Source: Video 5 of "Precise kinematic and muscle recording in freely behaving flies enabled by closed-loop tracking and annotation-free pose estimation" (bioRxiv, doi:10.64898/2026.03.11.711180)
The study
The authors film untethered adult Drosophila melanogaster from below with a camera that follows the animal (Spotlight), and analyse the images with neural networks trained on synthetic pictures from a simulated fly, without manual labelling (PoseForge).

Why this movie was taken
It is an example of PoseForge assigning each pixel to a body part. Left ("Input"): real infrared behaviour recording, rotated and cropped in every frame so that the fly points up; this causes apparent shakiness. Middle ("Predicted labels"): predicted classes: coxa, trochanter-femur, tibia and tarsus of each leg, two antennae, thorax, remaining body and background; no colour key is given. Right ("Confidence"): per-pixel map, colour bar 0 to 1 labelled "1 - entropy"; the caption calls it uncertainty, so the direction of the scale is unclear. Predictions are raw, without smoothing. Genotype is not stated for this clip. Recordings in the paper were at 330 Hz and 5.8 µm per pixel; playback is 0.2× speed. No clock or scale bar.

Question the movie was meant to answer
How are body parts labelled from frame to frame as the fly moves, and where does the per-pixel certainty vary?

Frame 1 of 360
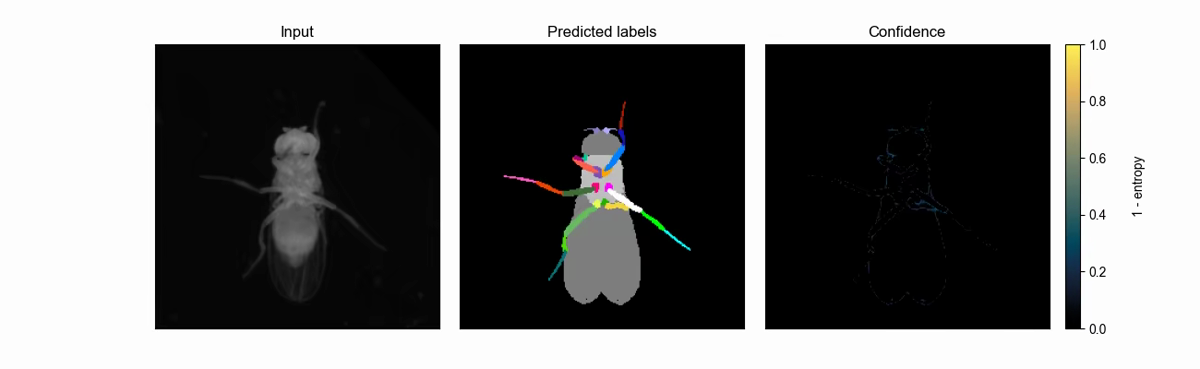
The system is an adult fly's walking apparatus, seen from below. Each of the six legs is a chain of coxa, trochanter-femur, tibia and tarsus hinged to the thorax. In other work, ventral nerve cord circuits drive the leg motor neurons, and proprioceptors report joint angle and load. Walking flies often alternate two tripods: front and hind legs of one side with the opposite middle leg. The movie asks whether a network trained on simulated flies can follow these segments as they bend, cross and hide one another.

The fly's posture already suggests opposed tripods: one front leg reaches past the head, the opposite middle leg extends sideways, and the hind femur on the reaching side is drawn forward. The other front leg is folded, while its partner middle and hind legs point backward, probably late in stance. One still frame cannot prove stepping.

The network labels five legs to the tarsus, but the forward-drawn hind leg only as coxa and femur. Its knee lies beside the middle femur, and its tibia and tarsus run back along the abdomen-wing edge, where they contrast poorly and are labelled as body. The map is faintly raised there and along outlines but near zero inside the body, so high values seem to mark uncertainty. The wings, folded together in the recording, are labelled as two lobes, perhaps inherited from the simulated fly.

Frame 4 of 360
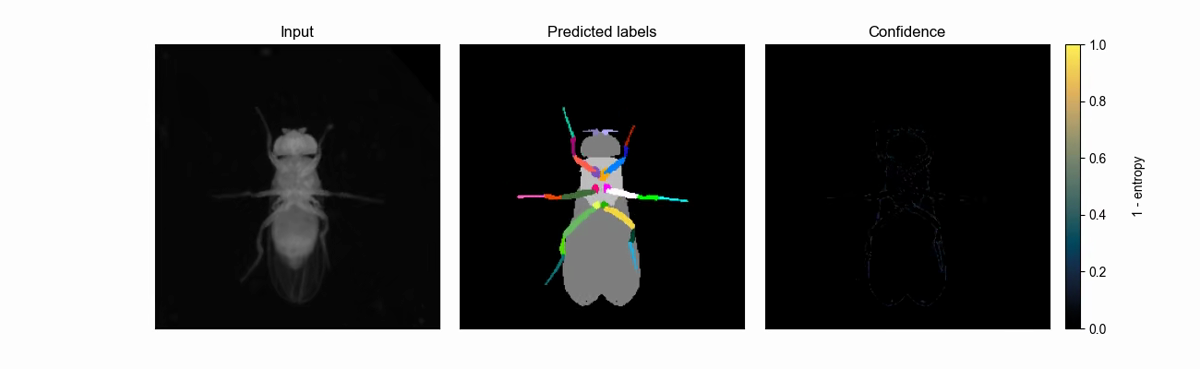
The fly is stepping, which supports the alternating-tripod reading. The folded front leg swings first: its tibia and tarsus unfold past the head, then splay outward. Its partner middle leg changes little at first, then swings abruptly from pointing backward to straight sideways, while the partner hind foot stays behind. This tripod is therefore staggered, and the front leg was probably already in swing, not late stance, at the start.

The other three legs move rearward relative to the body, as planted feet would while the fly advances: the front tarsus draws back beside the head, the middle leg turns from slightly forward to sideways, and the hind femur rotates backward. Known premotor circuits alternate flexor and extensor motor neurons to make such steps; none are visible here.

As the middle and hind femora separate, the network recovers the hind tibia and then the tarsus beside the abdomen, and the raised patch there fades, further evidence that high values mean uncertainty.

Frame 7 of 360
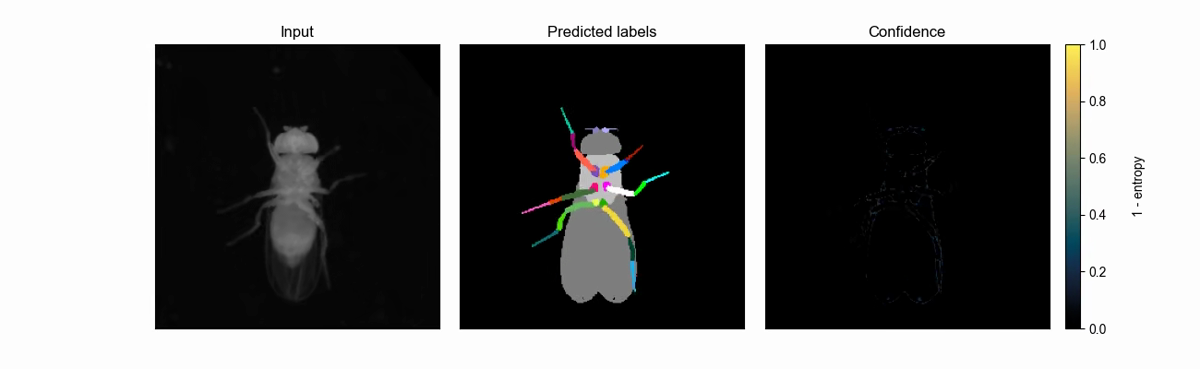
The lagging hind leg of the swinging tripod now comes forward, confirming the stagger. Its femur rotates from oblique to nearly sideways, carrying the bent tibia and tarsus away from the abdomen. Its partner middle leg also moves forward, mainly by bending at the femur-tibia joint, then its tip nearly stops, probably near touchdown. The partner front leg stays extended beyond the head, probably close to or at landing.

The opposite tripod keeps moving steadily rearward, as expected while it carries and propels the body: the front and middle tarsi slip back as the hind leg extends. In stick insects, a swinging hind leg delays lift-off of the middle leg on its side; similar coordination could explain why the middle leg here stays back-moving, though no circuit is visible.

The network keeps all six chains distinct. The stance front tibia shrinks to a few pixels, probably foreshortened or partly misassigned. Uncertainty remains faint, mostly at outlines and where the extended hind leg lies against the abdomen-wing edge.

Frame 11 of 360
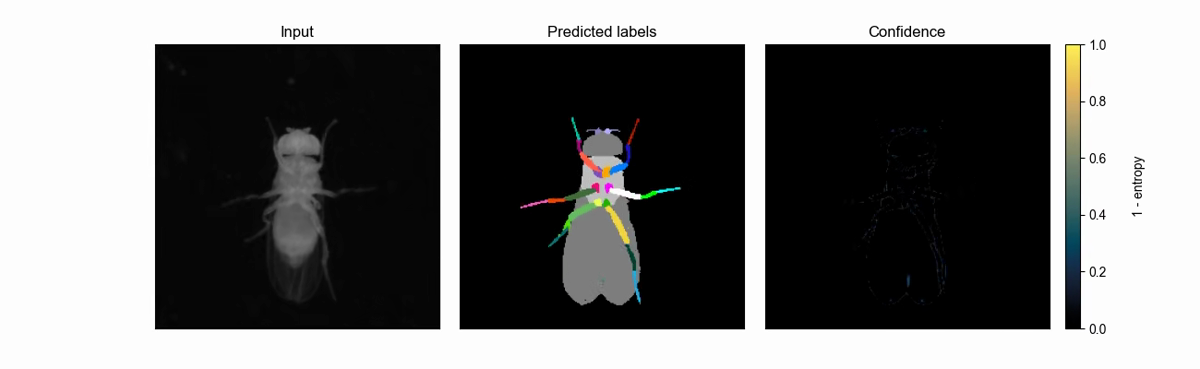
The fly is handing support from one tripod to the other, and the front leg again leads. The front leg that had been moving back draws its tarsus rearward a little more. It then abruptly reverses: the tibia unfolds and the tarsus reaches past the antennae, a fast swing probably driven by tibial extensor motor neurons after unloading. Its partner middle leg follows about two frames later, its foot just beginning to edge forward at the end of this stretch. The partner hind leg is still stretched behind, so it has probably not lifted off.

In the other tripod, the front leg retracts and the hind leg stops advancing, then shifts back as its femur rotates, consistent with both having landed. Their partner middle leg also slips slowly rearward throughout, as a planted foot would, which supports the touchdown inferred before.

The front tibia's recovery as the leg unfolds favours foreshortening as the cause of its earlier shrinkage. A few leg-labelled pixels appear over the wings near the abdomen tip, where no leg lies, and coincide with a raised patch, again suggesting high values mean uncertainty.

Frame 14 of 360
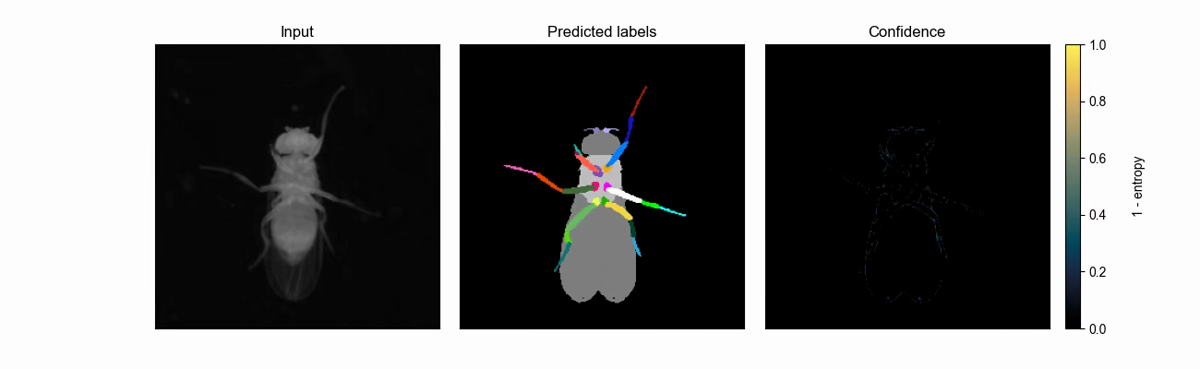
The support handover is now complete, and all three legs of the second tripod swing in the same staggered order as before. The front leg was already reaching; now its femur also swings forward, carrying the tibia and tarsus well past the head. The middle leg, which had only begun to edge forward, swings abruptly next, its tip moving from slightly behind to well ahead of its base. The hind leg starts slowly, then its femur rotates toward sideways and brings the foot forward along the abdomen. Falling load, sensed by campaniform sensilla, probably helps release each leg; in other insects this load signal gates swing.

The opposite tripod moves rearward as stance legs should. Its middle leg barely shifts at first, then sweeps back, as expected of a planted foot once the body moves on.

The retracting front tibia again shrinks to a few labelled pixels, mirroring the other side and supporting foreshortening. The stray patch over the wings disappears together with its raised signal, so that label comes and goes from frame to frame.

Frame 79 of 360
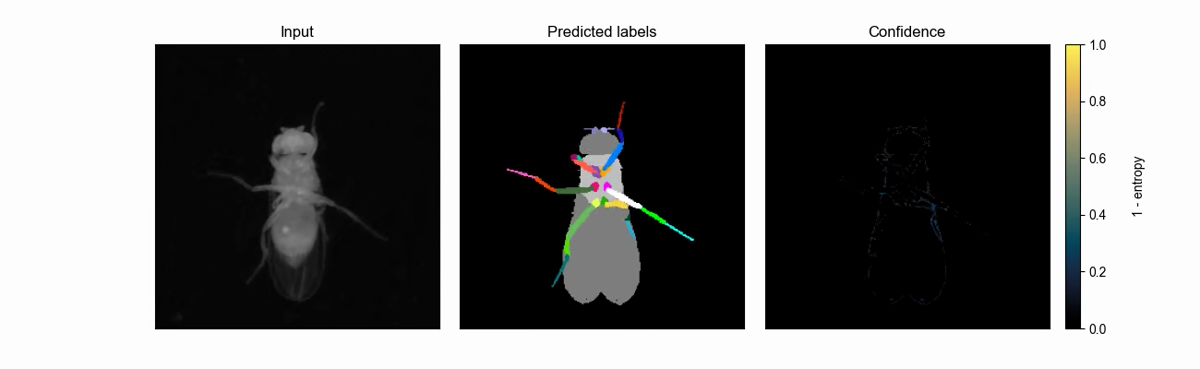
The fly has sustained the same alternating-tripod rhythm over about five cycles of 12-15 frames, with no sign of a gait change. In each tripod the front leg still lifts first, usually by a frame or two, and the opposite middle and hind legs follow almost together. The middle leg resets fastest, while all stance legs sweep back more slowly, as expected when premotor rhythm and leg feedback hold a steady phase.

In the latest cycle the two sides do not step equally. One middle leg sweeps through a wider arc than the other; on its side the front foot ends stance splayed outward, whereas the opposite front foot ends folded beside the head. Both front feet thus drift toward the wider-sweeping side, which suggests a gentle turn away from it. The floor agrees: over the last cycle or so it rotates around the fly by roughly 15-20° in that sense. Earlier cycles drift slightly the other way, so this looks like a wobble of heading rather than a steady turn.

The network again truncates the hind femur where the middle femur crosses it, with uncertainty raised along that leg. Stray leg labels over the wings also recur near the midline, perhaps a confusion with wing veins or edges.

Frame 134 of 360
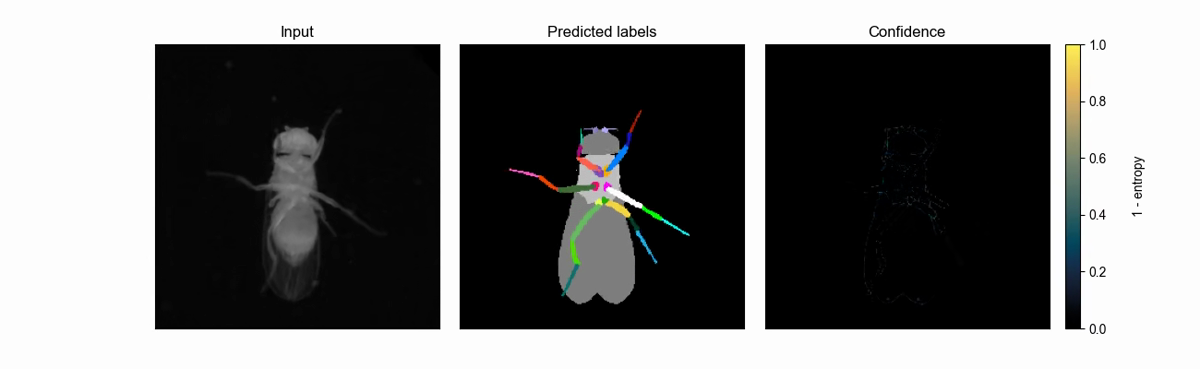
The fly keeps walking in the same alternating tripods with little change over about four more cycles. In each tripod the front leg still leads, followed by the opposite middle leg and then, at most a frame later, the hind leg.

The wider middle-leg stroke does not persist: both middle legs now sweep similar arcs. The feet still differ. On the formerly wider-sweeping side the front foot ends stance splayed outward, and the hind foot now lands well out from the abdomen and is drawn in during stance, while the opposite front foot is drawn inward across the head. Foot drift of this kind could mean a turn away from that side, but the floor shows none sustained: the body instead yaws roughly 15-20° toward that side within about one cycle early in this stretch, then holds nearly straight. Small sway, sideslip or course corrections are more likely; flies elsewhere steer with small changes in stride length and step direction (PMC12778575).

That hind femur now stays oblique rather than swinging fully sideways, so the middle femur does not cross it. The network labels its whole chain, and uncertainty there fades. The front tarsus over the head briefly becomes an isolated island, probably because leg and head contrast poorly, then rejoins its tibia as the leg unfolds.

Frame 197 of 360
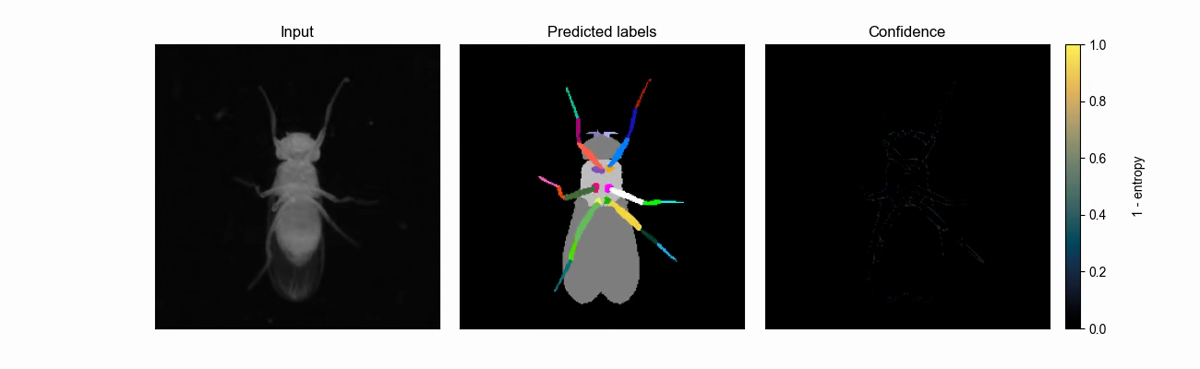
The fly has broken off its steady tripod in a sharp turn, backed up briefly, and now creeps forward, close to a pause. Regular stepping lasts about one more cycle. Then, within about 25 frames, floor specks swing around the fly as its body yaws about 50° toward the formerly wide-sweeping side. Midway through, the specks drift toward the head for about ten frames, so the fly retreats by about a sixth of its length. Its feet move forward relative to the body, and both middle legs end folded far ahead, then flick outward and back, probably as backward-directed steps. Elsewhere, moonwalker descending neurons command retreat (PMC7710706); whether they act here is unknown.

The creep follows. Over the last dozen frames, a span that earlier held a full cycle, neither middle leg swings, and one hind leg stays back. The planted feet barely move at first, then drift rearward a little faster. The remaining legs step mostly in turn: the turn side's hind leg, the opposite front leg, then the near front leg, leaving both front legs extended. Slow flies elsewhere use the tripod less and often swing fewer legs at once (PMC3545443).

The network keeps six chains through the turn, even where a middle leg folds across the front leg. The forward hind tibia shrinks and recovers, probably foreshortening. Isolated labels near the front feet sit on floor specks.

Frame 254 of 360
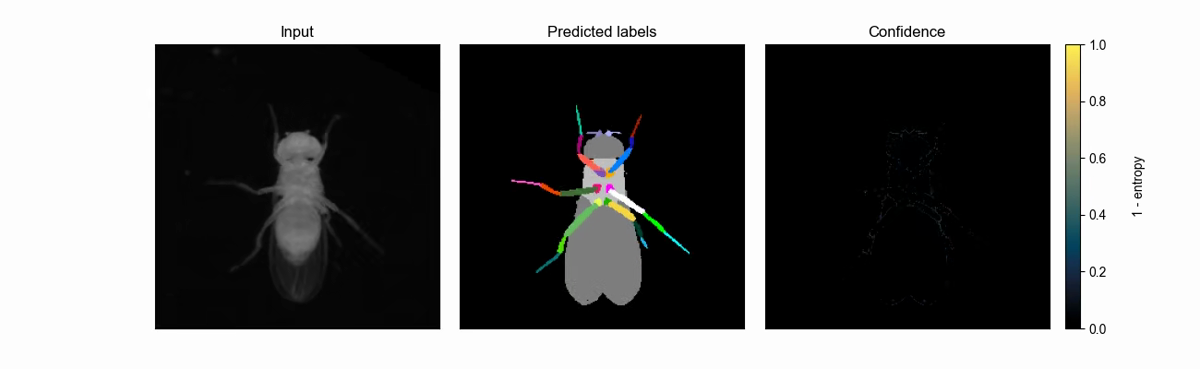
The fly has recovered from its near-pause and walks again in alternating tripods, with a cycle about as long as before. Each tripod still swings front leg first, then the opposite middle leg, then the hind leg, so the slowdown left the coordination intact. Probably the descending walking drive rose again onto the same leg circuits in the ventral nerve cord.

The fly also turns back. Floor specks rotate around it by at least 20° over these cycles, so the body yaws away from the formerly wide-sweeping side. In the latest cycle the feet fit this: that side's middle leg travels from ahead of its base to well behind it, its front foot ends stance splayed outward, and the other front foot folds over the head. The opposite hind leg, which previously lay far back at this phase, now stays forward, and its foot drifts outward in late stance. Elsewhere, outer legs lengthen and inner legs shorten their strides in turns (PMC12778575), although here the middle-leg difference is clear only in this cycle.

The network keeps all six chains, and uncertainty remains faint along outlines. Both front tibiae shorten when folded and lengthen in swing, again supporting foreshortening.

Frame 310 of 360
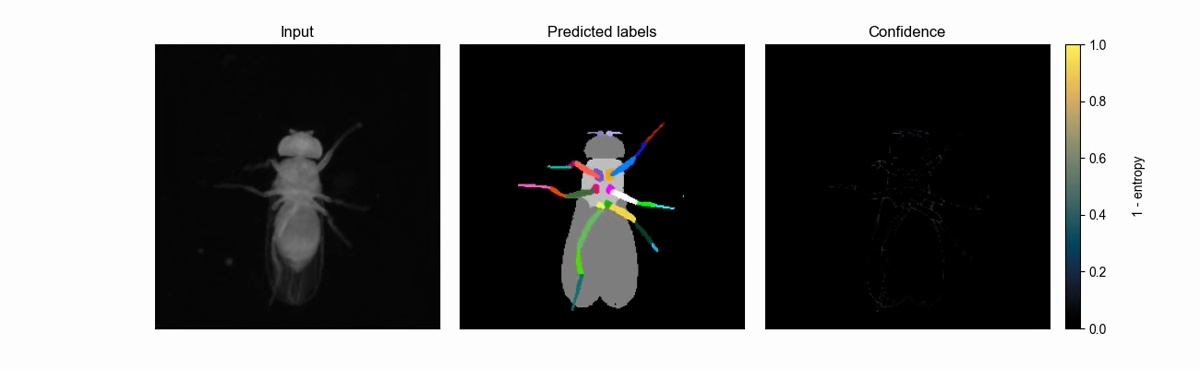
After about three more tripod cycles the fly slows and reverses its turn, pivoting toward the formerly wide-sweeping side. Floor specks rotate around it by about 15-20° in that sense. The front leg that used to fold over the head sweeps outward until its tarsus points sideways, while its side's hind leg stretches back and is drawn in along the wing. The opposite hind foot shifts outward, then forward. These feet shift in the same rotational sense around the body, opposite to before, as planted feet would while the body yaws the other way.

The front leg on the inner side of the turn stays extended and reaches further outward. The inner middle foot creeps forward before slipping back, while the outer middle foot sweeps rearward. This suggests slow stepping dominated by rotation; elsewhere, descending steering neurons alter strokes unequally between sides, probably also here.

The network keeps six chains, but it takes a floor speck for part of the inner middle tarsus. The label first joins the speck to the foot as a bent tip, then leaves it as a detached dot that slides back with the floor. The outer hind tibia lengthens as that leg extends, again supporting foreshortening.

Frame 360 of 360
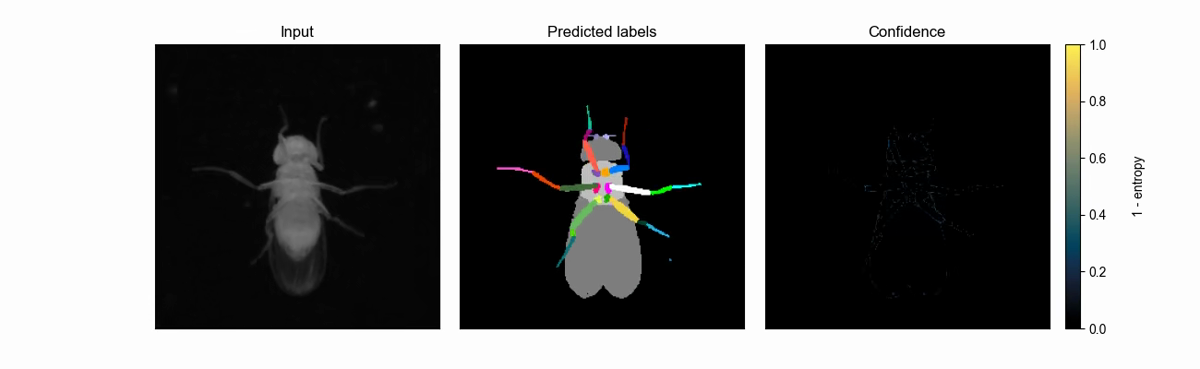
After about two more tripod cycles the fly slows almost to a halt and turns the other way again, away from the formerly wide-sweeping side, so the reversed pivot was brief. Floor specks ahead of the head drift toward the outer side and rotate around the fly by about 20° with little fore-aft motion, independent evidence of yaw, though some sidestepping could contribute.

The middle legs divide the work. The outer one swings forward abruptly, then sweeps slowly rearward. The inner one does the opposite: it creeps forward with the inner hind foot, as planted feet would during the pivot, then flicks outward and back, probably a backward-directed step. Sharply turning insects elsewhere can step this way with inner legs, so descending steering signals may have altered this leg's stroke. The inner front leg reaches outward, then is drawn beside the head at about the specks' pace, probably planted; the outer front leg folds inward, probably starting swing.

Uncertainty rises along the outer hind leg, where the network adds a detached tarsus fragment. The fragment slides rearward about as far as the floor rotates there and persists after the leg's own tarsus is complete, so it is probably floor debris, although little is visible there in the recording.

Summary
An adult fly walks by moving six jointed legs in two alternating tripods. Planted legs push slowly rearward relative to the body while the others swing quickly forward. Elsewhere, ventral nerve cord circuits tuned by load and joint sensors and by descending commands produce this pattern; none are visible here. From frames 1 to about 147, each leg repeats a fast-forward, slow-back stroke roughly every 12-15 frames. Within each tripod the front leg leads by a frame or two, and the opposite middle leg and the hind leg follow almost together. Floor specks, which rotate around the body-aligned fly, show its turns: heading wobbles by 10-20° during this stretch, with no steady turn. Near frames 147-172 the rhythm breaks. The fly yaws about 50° toward one side and, near frames 158-167, backs up by about a sixth of its length. It then creeps, close to a pause, until about frame 197. Alternating tripods return by about frame 206, while the fly turns back by at least 20°. It pivots the opposite way by about 15-20° near frames 298-312, then nearly stops and turns back by about 20° from frame 343. Frames cannot be safely converted to milliseconds because the movie's sampling is not stated.

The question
The movie answers this partly. The network usually keeps six leg chains distinct as segments fold, extend and shift (frames 11, 254), even when a middle leg folds across a front leg (frames 170-172). It falters where a leg is crossed or lies on the body edge: the forward-drawn hind leg is cut short in frame 1 and broken in frame 79. It also places stray leg labels over the wings (frame 11), and it takes floor specks for tarsus, which explains detached dots near the feet (frames 195, 310). The map rises at outlines, crossings and stray labels but stays near zero inside the body, so high values almost certainly mean uncertainty, despite the "1 - entropy" label. Low uncertainty does not guarantee correctness: the overlapping wings are labelled as two lobes with a quiet interior. Accuracy cannot be judged without ground truth.

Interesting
1. The front leg's lead within each tripod returns after the near-pause. It could reflect fixed phase lags between leg circuits. I am fairly sure that the front leg leads; the middle-hind lag is about one frame or less, at the limit of the sampling. Test: measure swing onsets across speeds and flies, then silence leg load or joint sensors.

2. Near frames 158-167 the feet on both sides creep forward together while floor specks also move toward the head, so the fly really backs up, in the middle of a turn. I am confident of the movement; the cause is unknown. Moonwalker descending neurons drive retreat elsewhere (PMC7710706). Test: put foot positions into arena coordinates using the camera track, then silence or activate these neurons.

3. Near the end, the inner middle leg creeps forward, then flicks outward and back while the outer one steps normally. Both middle legs make a similar flick near frames 167-174, after the retreat. These may be reversals of stroke direction during backing and sharp turning. Confidence is low, from two episodes. Test: detect foot contact from a side view across many turns, and silence steering neurons on one side.

